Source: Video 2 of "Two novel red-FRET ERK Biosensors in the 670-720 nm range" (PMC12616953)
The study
The authors build two red/far-red FRET reporters of ERK kinase activity (REKAR67, REKAR76) and compare them with the existing CFP/YFP reporter EKAREN4 in live human mammary epithelial MCF-10A cells carrying both.

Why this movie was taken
It is the EKAREN4 view of cells that also express REKAR67; the REKAR67 view is a separate movie. Both reporters are localized to the nucleus. A single widefield panel (20x) shows the pseudo-coloured CFP/YFP ratio; the colour bar runs from dark red (about 0.24) to white (about 0.93). The paper's figure key gives white as low FRET and red as high FRET; higher FRET reports more phosphorylated ERK substrate in the sensor. Per the video legend, 100 ng/mL EGF is added at 30 min, then 500 nM each of PD-0325901 (MEK inhibitor) and gefitinib (EGFR inhibitor) at 2.5 h; treatment labels are printed top right. Images every 6 min; clock 0.1 to 8.1 h. Scale bar: 100 µm in the figure made from this movie, not stated for the movie itself.

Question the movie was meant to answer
Does the EKAREN4 colour of the cells change after each treatment, how, when, and how uniformly across the field?

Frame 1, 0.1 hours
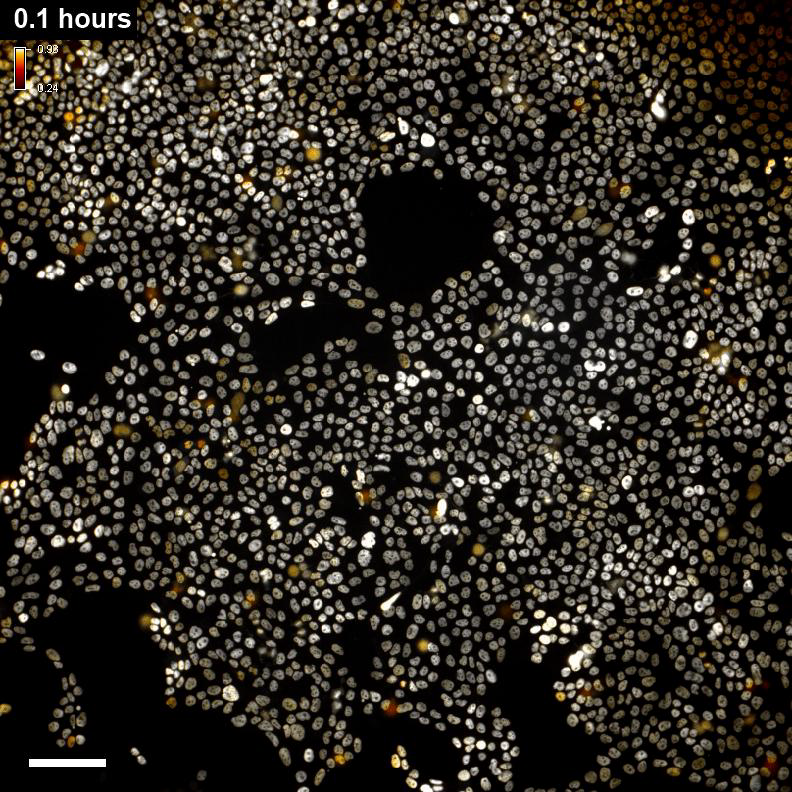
These MCF-10A mammary epithelial cells form a crowded sheet with several cell-free gaps, and each carries EKAREN4 in its nucleus, where dark spots are probably nucleoli that exclude the sensor. When EGF binds EGFR, Ras, RAF and MEK normally relay the signal to ERK, and active ERK enters the nucleus. There it phosphorylates the sensor's substrate peptide, which then binds the sensor's phospho-binding domain and raises FRET, lowering CFP/YFP; phosphatases reverse this. EGF will test how fast and how evenly the sheet switches ERK on; blocking EGFR and MEK together will then test whether sustained signalling needs their continued input.

Before EGF, ERK activity is low in most cells, since nearly all nuclei sit at the low-FRET end of the scale. Some nuclei differ: in the close-up, a small group reads intermediate FRET around a few compact, higher-FRET bodies that look like shrunken, dying nuclei. Apoptotic cells in MCF-10A sheets are known to trigger radial ERK waves through EGFR (PMC11308913), and this may be one; a fixed difference between cells in sensor reading would look the same in a single frame. Several blurred, rounded higher-FRET objects lack a nuclear outline. They are probably cells rounded up for mitosis, their sensor spread through the cytoplasm after nuclear envelope breakdown, though some may be dying cells; neither reports nuclear ERK reliably. The graded shift toward the upper right corner probably reflects uneven illumination or background rather than regional ERK activation.

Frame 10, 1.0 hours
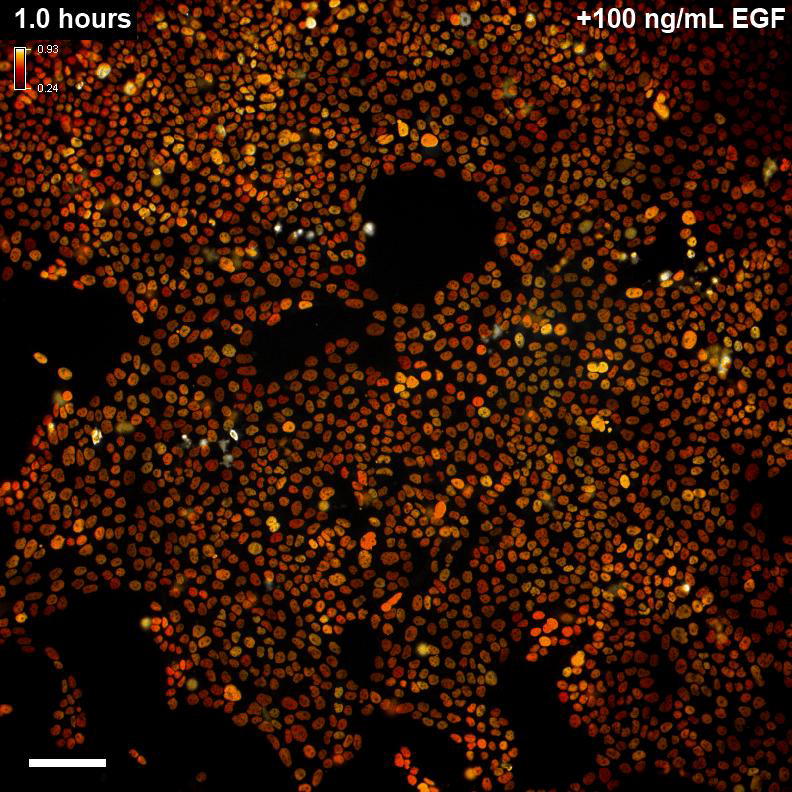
EGF switches ERK on in nearly every cell almost at once. Nuclei still show low FRET at 0.6 h, but by 0.7 h about 99% of those that can be followed have moved deep into the high-FRET range, the median CFP/YFP falling from about 0.92 to 0.67 on the colour scale within one 6-min step and with no front crossing the sheet. That fits a saturating dose reaching all the cells together and driving EGFR–Ras–RAF–MEK signalling, so that ERK outpaces the phosphatases acting on the sensor.

ERK activity peaks at 0.7 to 0.8 h, then partly relaxes. By 1.0 h most nuclei have drifted back to about 0.74, still far from baseline. The likely causes are receptor internalization and ERK's negative feedback on SOS and RAF. Relaxation is uneven: cells along several gap edges keep slightly higher FRET than interior cells.

Before EGF acts, the sheet is not wholly silent. In the dense region toward the lower right, one nucleus gains FRET at 0.3 h, several neighbours join it at 0.4 h around a shrinking, crescent-shaped nucleus, and most fade by 0.6 h. This looks like a local ERK pulse spread by a dying cell. In the earlier patch, by contrast, most intermediate nuclei simply hold their reading, though one fades and two others light up. The fragmenting bodies there turn to low FRET by 0.9 to 1.0 h, possibly because dying cells' proteases cut the sensor.

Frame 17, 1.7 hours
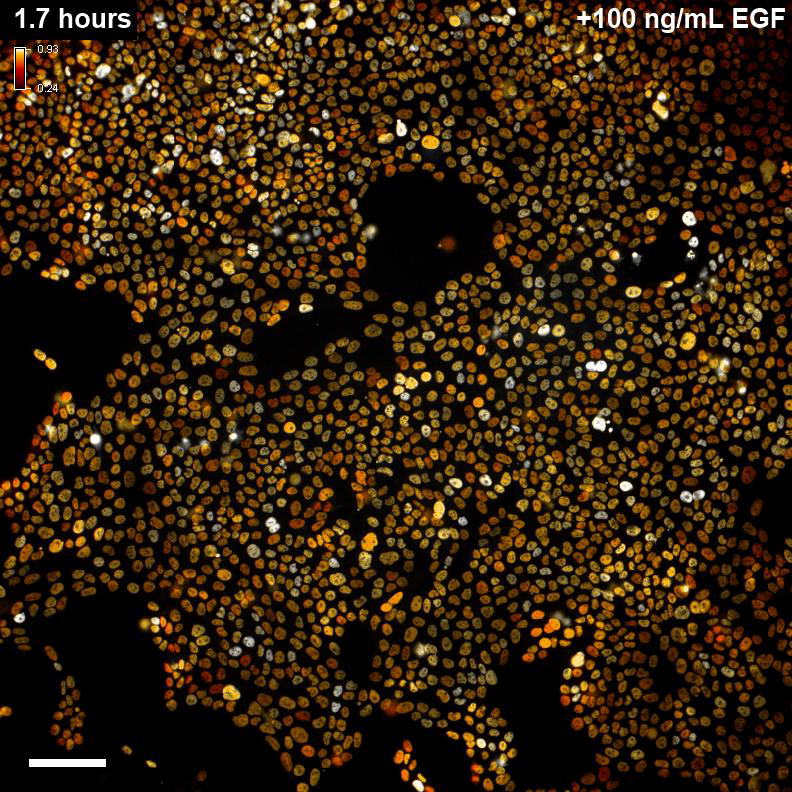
ERK activity keeps falling although EGF is still present, so the sheet is adapting to the ligand. Most nuclei lose FRET quickly between 1.0 and about 1.3 h, then change little up to 1.7 h, settling between their early peak and the pre-EGF baseline. The steep part comes only 20 to 40 min after the cells responded, which fits EGFR downregulation and the fast feedback on SOS and RAF; newly made ERK-induced phosphatases such as DUSPs probably help to hold the lower level afterwards. The sensor cannot separate these.

The common response now breaks into cell-by-cell differences. By 1.7 h scattered nuclei, about 3% of them, are back at very low FRET while immediate neighbours stay intermediate, probably because cells differ in receptor number, feedback strength or phosphatase level. EGF-treated MCF-10A cells are known to pulse ERK asynchronously. Here nearly all nuclei are still declining, but an odd one reverses: a nucleus in the dense sheet above the central gaps falls close to baseline by 1.5 h and is back at clearly higher FRET by 1.7 h, without its neighbours following.

Edge position alone does not sustain ERK: cells along the left and lower gaps keep higher FRET, yet several lining the small right-hand gap fall to very low FRET.

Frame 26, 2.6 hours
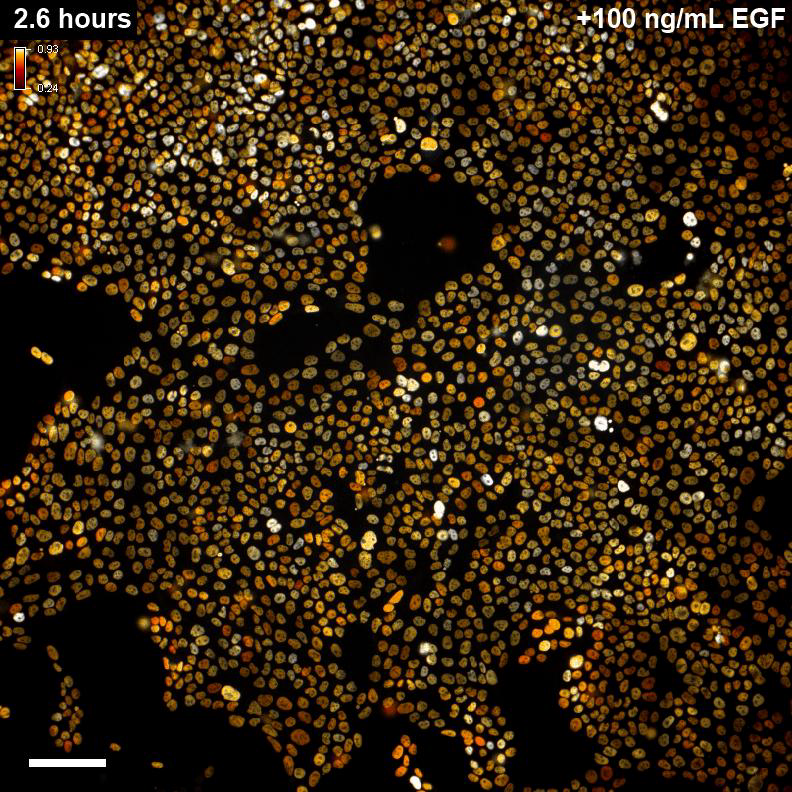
ERK activity keeps sinking, but slowly: between 1.7 and 2.6 h, with EGF still present, many nuclei drift gradually toward lower FRET. The initial surge has thus given way to a weak, sustained signal, probably because the remaining EGFR–MEK input is nearly balanced by feedback and phosphatases.

On top of this slow decline, single cells switch ERK back on at different times. About 3% of the nuclei that can be followed jump to higher FRET within two or three frames between roughly 1.9 and 2.6 h. In the central sheet one nucleus rises by about 2.1 h and stays high, while two nearby nuclei that had been at very low FRET jump at 2.3 h; elsewhere a nucleus pulses and returns within about half an hour. The REKAR67 view shows the same rises in nearly all of these cells that carry it, so these are real kinase pulses rather than a fault of one sensor. Most immediate neighbours do not follow and no wave crosses the sheet, so cells are probably escaping their own feedback one by one, though a few adjacent pairs rise together.

Clusters beside the lower gaps hold higher FRET throughout. Part of this offset was already present before EGF, so it reflects sensor reading or background as well as local signalling.

There is no abrupt inhibitor response yet: the 2.6 h frame is still labelled EGF and closely resembles 2.5 h. It therefore serves as the baseline for the EGFR and MEK block.

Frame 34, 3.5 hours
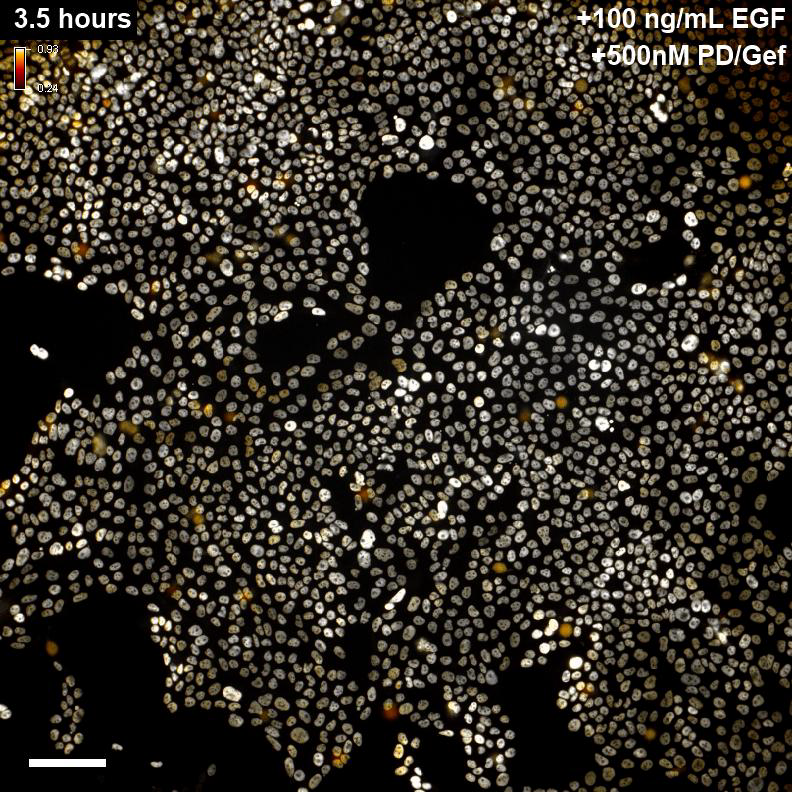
Blocking EGFR and MEK shuts ERK signalling down across the sheet within minutes. Nuclei hold their adapted, intermediate FRET through 2.9 h, then most have lost much of it by 3.1 h, when the inhibitor label first appears, later than the legend's 2.5 h. By 3.2 h most sit near the low-FRET end, with little further change to 3.5 h. The weak late signal therefore needed continuous upstream input: without MEK, phosphatases probably strip both ERK and the sensor quickly. The paired drugs cannot show how much EGFR itself contributed.

Cells beside the lower gaps and on the left edge, which had held higher FRET, lag at 3.1 h but largely follow, as do the nuclei that had pulsed in the centre, so their differences also depended mostly on EGFR–MEK input.

Cell division continues through the block. Between the left and central gaps a cell loses its sharp nucleus at 2.7 h, rounds up at intermediate FRET and splits into two by 3.3 h. Some of the blurred, rounded high-FRET objects are therefore mitotic cells, whose sensor has left the nucleus; others hardly change and may be dying cells or debris. One in the central gap vanishes as the label appears, probably dislodged by drug addition. The upper right corner still reads higher, probably from uneven background.

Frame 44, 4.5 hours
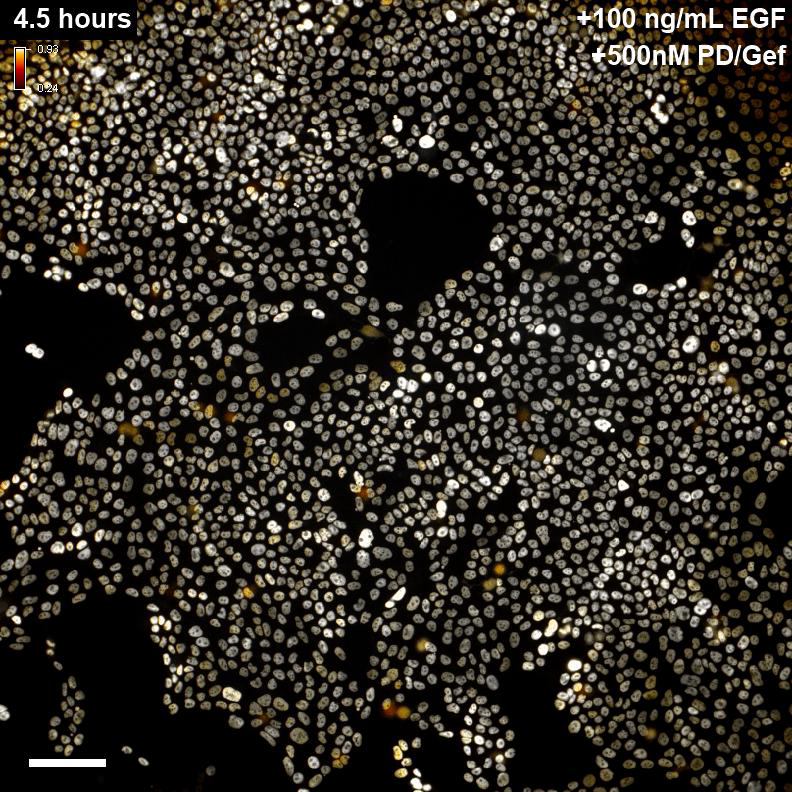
ERK stays off: with EGFR and MEK both blocked, the sheet holds its low-FRET state from 3.5 to 4.5 h despite EGF still being present, with no general rebound. The single-cell pulses seen under EGF have also stopped: of about 1,200 nuclei followed, only one rises, and it lies among cells entering division. Those pulses therefore needed EGFR–MEK input. In other cells, losing ERK's negative feedback can let RAF reactivate MEK. Any such pressure here is evidently too weak to overcome the combined block, leaving phosphatases to keep the sensor dephosphorylated.

A few sharply focused nuclei between the left gap and the small central gap keep intermediate FRET throughout, beside low-FRET neighbours. Those that can be traced back read the same before EGF and stayed above their neighbours during the response, so the difference is probably a fixed sensor offset, such as an unusual CFP/YFP balance, rather than ERK activity that resists the drugs.

Cells already committed to division keep going. In the lower central sheet one cell rounds up by 3.7 h and stays round at intermediate FRET, and a neighbour rounds up by 4.1 h and is elongating at 4.5 h. Their sensor has spread through the cell, and with MEK blocked the raised FRET may come from a mitotic kinase or from the rounded shape rather than from ERK. The gap edges barely advance, but without an uninhibited comparison this cannot be attributed to ERK loss.

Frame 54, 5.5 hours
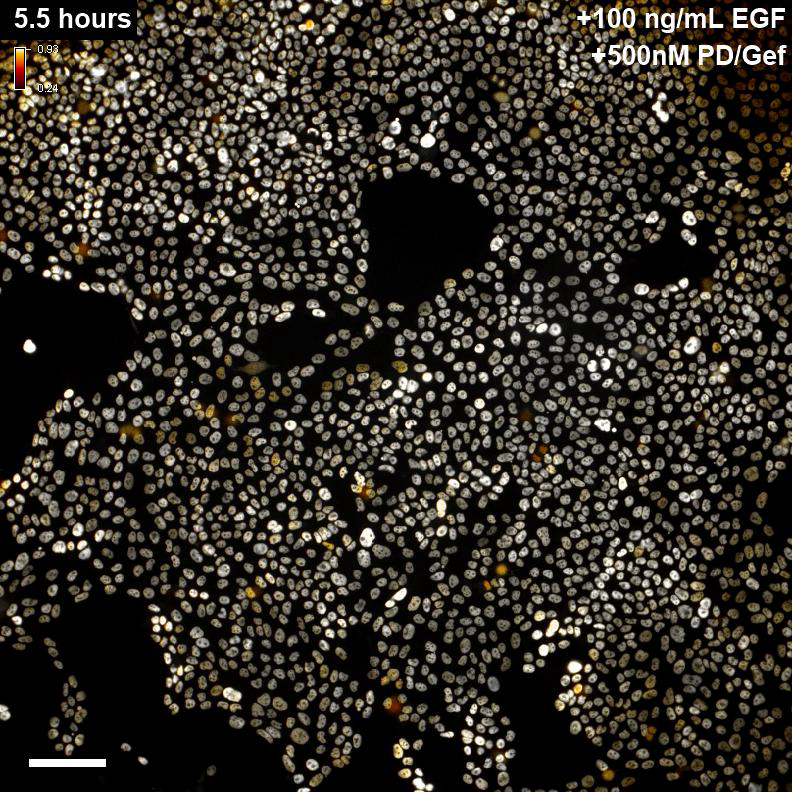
ERK stays off. By 5.5 h, more than two hours after the inhibitor label appeared, nearly all nuclei remain near the low-FRET end with no drift back, no pulse and no spreading patch, although EGF is still present. The EGFR–MEK block is therefore durable on this timescale: any pathway rewiring or drug loss has not restored enough ERK activity to outpace the phosphatases acting on the sensor.

The intermediate-FRET nuclei between the left and small central gaps persist almost unchanged, sharply focused and with visible nucleoli, as a fixed sensor offset would.

A few cells divide despite the block. In the lower central sheet the cell that was elongating at 4.5 h has become two by 4.7 h, and one of the small new nuclei reads high FRET from about 5.1 h while its sister stays lower. Its partner above is still rounded, more than an hour and a half after it rounded up, so its division is slow. Beside the small central gap another cell loses its nuclear outline at 5.4 h as the sensor floods the cytoplasm. These local FRET changes follow the division cycle, not EGF signalling.

In the left gap, two isolated cells that had answered both EGF and the inhibitors like the rest of the sheet press together until their nuclei overlap and look like one compact body by about 5.5 h. With no neighbours to spread against, they have probably contracted onto each other.

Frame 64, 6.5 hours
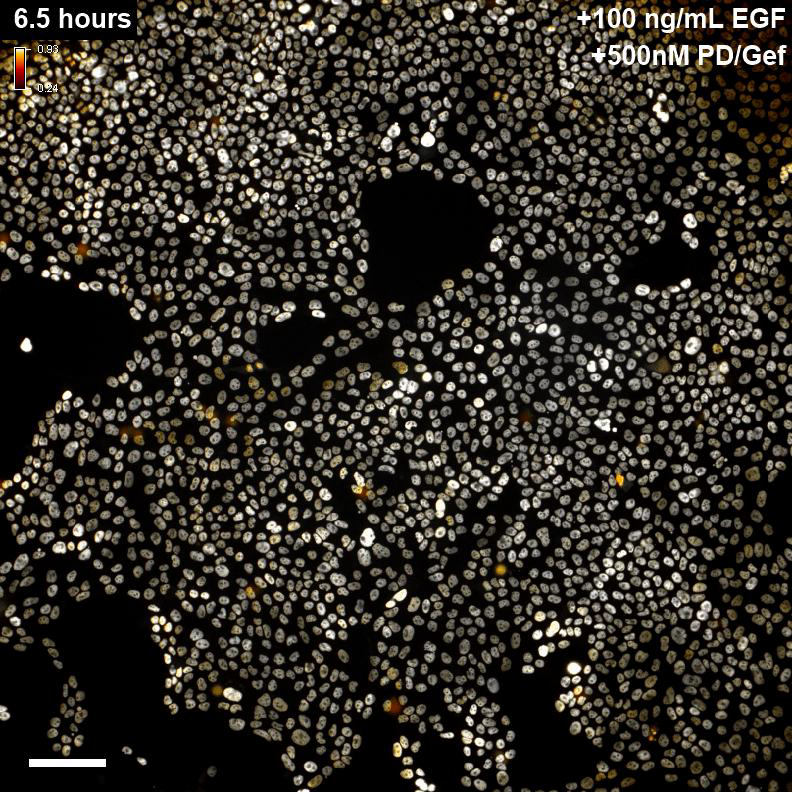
ERK remains off: from 5.5 to 6.5 h nearly all nuclei hold the low-FRET state, with no rebound or spreading pulse. The EGFR–MEK block thus still outlasts EGF and any compensatory feedback, more than three hours after the inhibitor label appeared.

The visible changes belong to single cells. Beside the small central gap, the cell whose nucleus had just dissolved rounds up at intermediate FRET, splits by 6.1 h at very low FRET, and its two compact new nuclei read higher FRET at 6.5 h. In the sheet right of centre, another pair of small nuclei, probably recent sisters, fades from high to low FRET by about 6.0 h. Raised FRET around division under a MEK block is unlikely to be ordinary ERK signalling. The cell rounded since 3.7 h in the lower central sheet still has not divided.

One cell to the lower right of centre takes a different path. Its bright, compact low-FRET nucleus shrinks and becomes irregular at 6.2 h, jumps to higher FRET by 6.3 h and stays there at 6.5 h, while a faint haze appears beside it and its neighbours do not respond. Collapse together with the one-step change suggests cell death rather than renewed ERK signalling.

Several intermediate-FRET nuclei between the left and small central gaps still persist, as a fixed sensor offset would. The gap borders barely move.

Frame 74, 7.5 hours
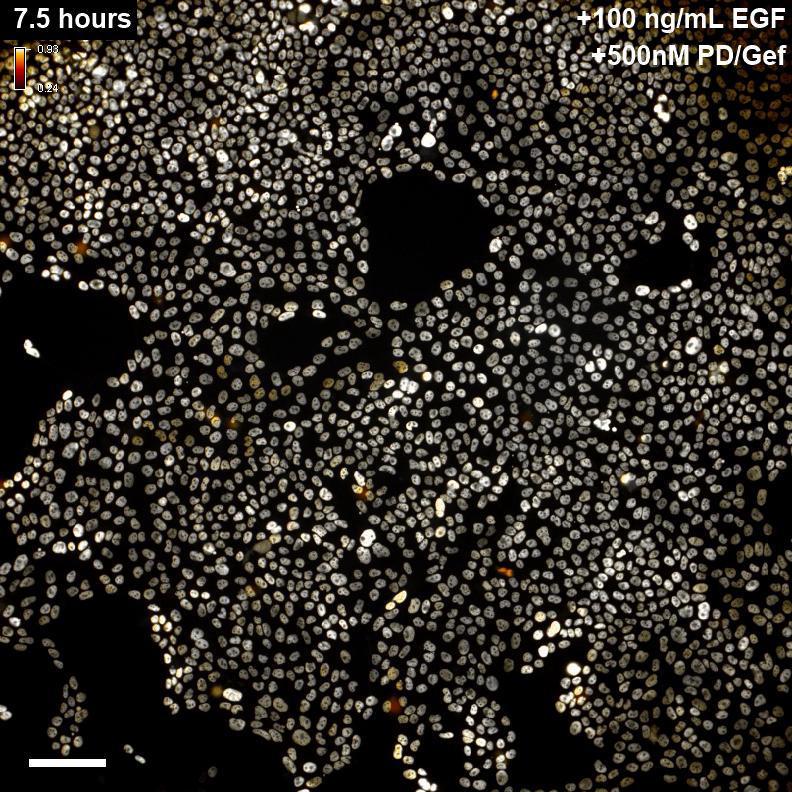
ERK stays off through another hour: nearly all nuclei remain at the low-FRET end from 6.5 to 7.5 h, with no rebound or spreading pulse. More than four hours after the inhibitor label appeared, the EGFR–MEK block still leaves phosphatases in control of the sensor.

The intermediate-FRET nuclei between the left and small central gaps again hold steady, as a fixed sensor offset would. The two new nuclei beside the small central gap lose their raised FRET and join the low-FRET sheet by about 7.1 h, so the rise after division was brief.

In the lower central sheet, the cell that rounded up by 3.7 h finally divides: it pales at 6.8 h, separates into two bodies by 6.9 h, and both daughters then flatten and reach high FRET by about 7.2 to 7.5 h without neighbours responding. It took about three hours from rounding to splitting, far longer than the under-one-hour division beside the small gap, so this mitosis was probably delayed; one cell cannot show whether the drugs did it.

The condensed cell that had jumped to higher FRET loses that signal by about 7.1 h and swells into a blurred, very low-FRET body by 7.5 h, which suits a dying cell better than ERK signalling.

In the left gap the overlapping pair shows two lobes again by 7.5 h, so the two cells have shifted against each other rather than merged or died.

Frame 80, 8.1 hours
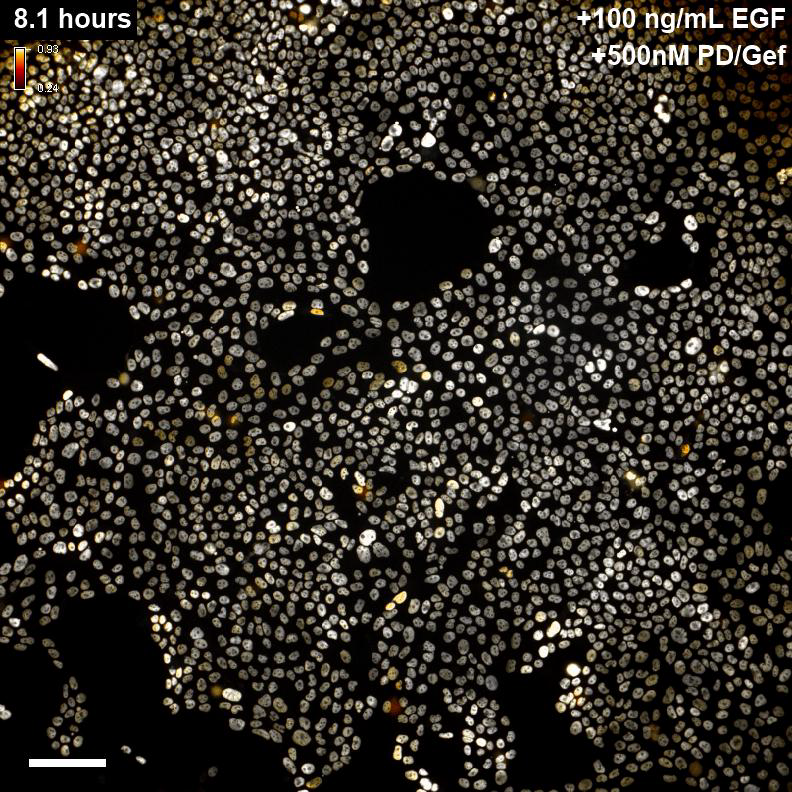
ERK stays off to the end: from 7.5 to 8.1 h nearly all nuclei hold low FRET, with no rebound or spreading pulse, about five hours after the inhibitor label appeared. Over the whole movie, the sheet switched ERK on almost together with EGF, adapted unevenly with scattered single-cell pulses, then lost the remaining signal and the pulses under the EGFR–MEK block, so sustained activity required upstream input throughout.

One late exception is a bright, compact nucleus on the upper edge of the small central gap, which begins to gain FRET at 8.0 h and reads clearly higher at 8.1 h as it thins and flattens, while its close partner stays low. The dying cell in the lower right sheet began the same way, with a bright, condensed nucleus that changed shape as its reading jumped, so early cell death seems likelier than escape from the block; two frames cannot settle it. The intermediate-FRET nuclei below that gap remain steady, as a sensor offset would.

In the left gap, the two cells line up end to end and drift toward the gap's lower border, looking like one rod by about 7.9 h. Both had responded to EGF and to the inhibitors, so they are probably living cells crawling as a pair.

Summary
EGF-bound EGFR normally drives Ras, RAF, MEK and ERK; active nuclear ERK phosphorylates EKAREN4, raising FRET and lowering CFP/YFP, while phosphatases reverse this. At 0.1 h most cells in this MCF-10A sheet had little ERK activity. EGF, due at 0.5 h, switched ERK on almost everywhere between 0.6 and 0.7 h without a visible front, suggesting that ligand reached all cells together. Activity partly relaxed by 1.0 h, fell further to about 1.3 h, then sank slowly to 2.6 h at uneven levels, with about 3% of cells pulsing on their own from about 1.9 h. Known feedback on SOS and RAF, receptor downregulation and induced phosphatases probably explain this adaptation, although the sensor cannot separate them. After the EGFR and MEK inhibitors, the remaining signal collapsed between 2.9 and 3.2 h, the pulses stopped, and nuclei stayed near baseline to 8.1 h. Sustained ERK activity therefore depended on continuous EGFR–MEK input, and phosphatases probably reset both ERK and the sensor within minutes once it stopped. A few cells still divided under the block, briefly changing FRET as their sensor left and re-entered the nucleus.

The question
Yes; the movie answers this clearly for direction and timing, and largely for uniformity. After EGF, about 99% of the nuclei that could be followed moved from low to high FRET within one 6-min step, the 0.6 to 0.7 h frames (median CFP/YFP about 0.92 to 0.67 on the colour scale), then adapted to intermediate values (about 0.74 at 1.0 h and 0.85 at 1.7 h) that differed between neighbours. After the inhibitors, nearly all returned to low FRET from 2.9 to 3.2 h, cells beside the lower gaps and left edge lagging at 3.1 h; 4.5, 6.5 and 8.1 h confirm persistence. The REKAR67 view of the same cells follows the same course, and a non-phosphorylatable REKAR67 under the same protocol shows no shift toward high FRET, so for REKAR67 the change requires phosphorylation. The label appears at 3.1 h rather than the legend's 2.5 h, so the exact delay is uncertain. Baseline nuclei sit at the top of the colour scale, so differences among them may be hidden, and the upper right corner needs background correction.

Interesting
First, neighbours adapt differently to the same EGF, and some switch ERK back on alone: between 1.9 and 2.8 h, 33 of 1,020 followed nuclei jumped to higher FRET, and REKAR67 agreed in nearly all that carried it. From 3.5 h under inhibitors almost none did. The pulses are fairly certain, their cause is not. Track cells, then stain them for EGFR, DUSPs and phospho-ERK, and vary density.

Second, several sharp nuclei below the small central gap keep intermediate FRET under inhibition, to 8.1 h. Those traced back read the same before EGF, so a stable sensor offset is by far likeliest. Rounded higher-FRET bodies that divide, and their daughters, are a separate case: ERK, a mitotic kinase or rounding could explain them. Compare with REKAR67, phospho-ERK staining, a non-phosphorylatable EKAREN4 and a CDK1 inhibitor.

Third, before EGF, a nucleus toward the lower right gained FRET at 0.3 h, and several neighbours followed at 0.4 h around a condensing nucleus, fading by 0.6 h. A dying cell probably triggered this pulse, as known in MCF-10A sheets through MMP and EGFR (PMC11308913); confidence is moderate from one event. Image unstimulated sheets faster with a caspase reporter, with and without ADAM17 or EGFR inhibition.

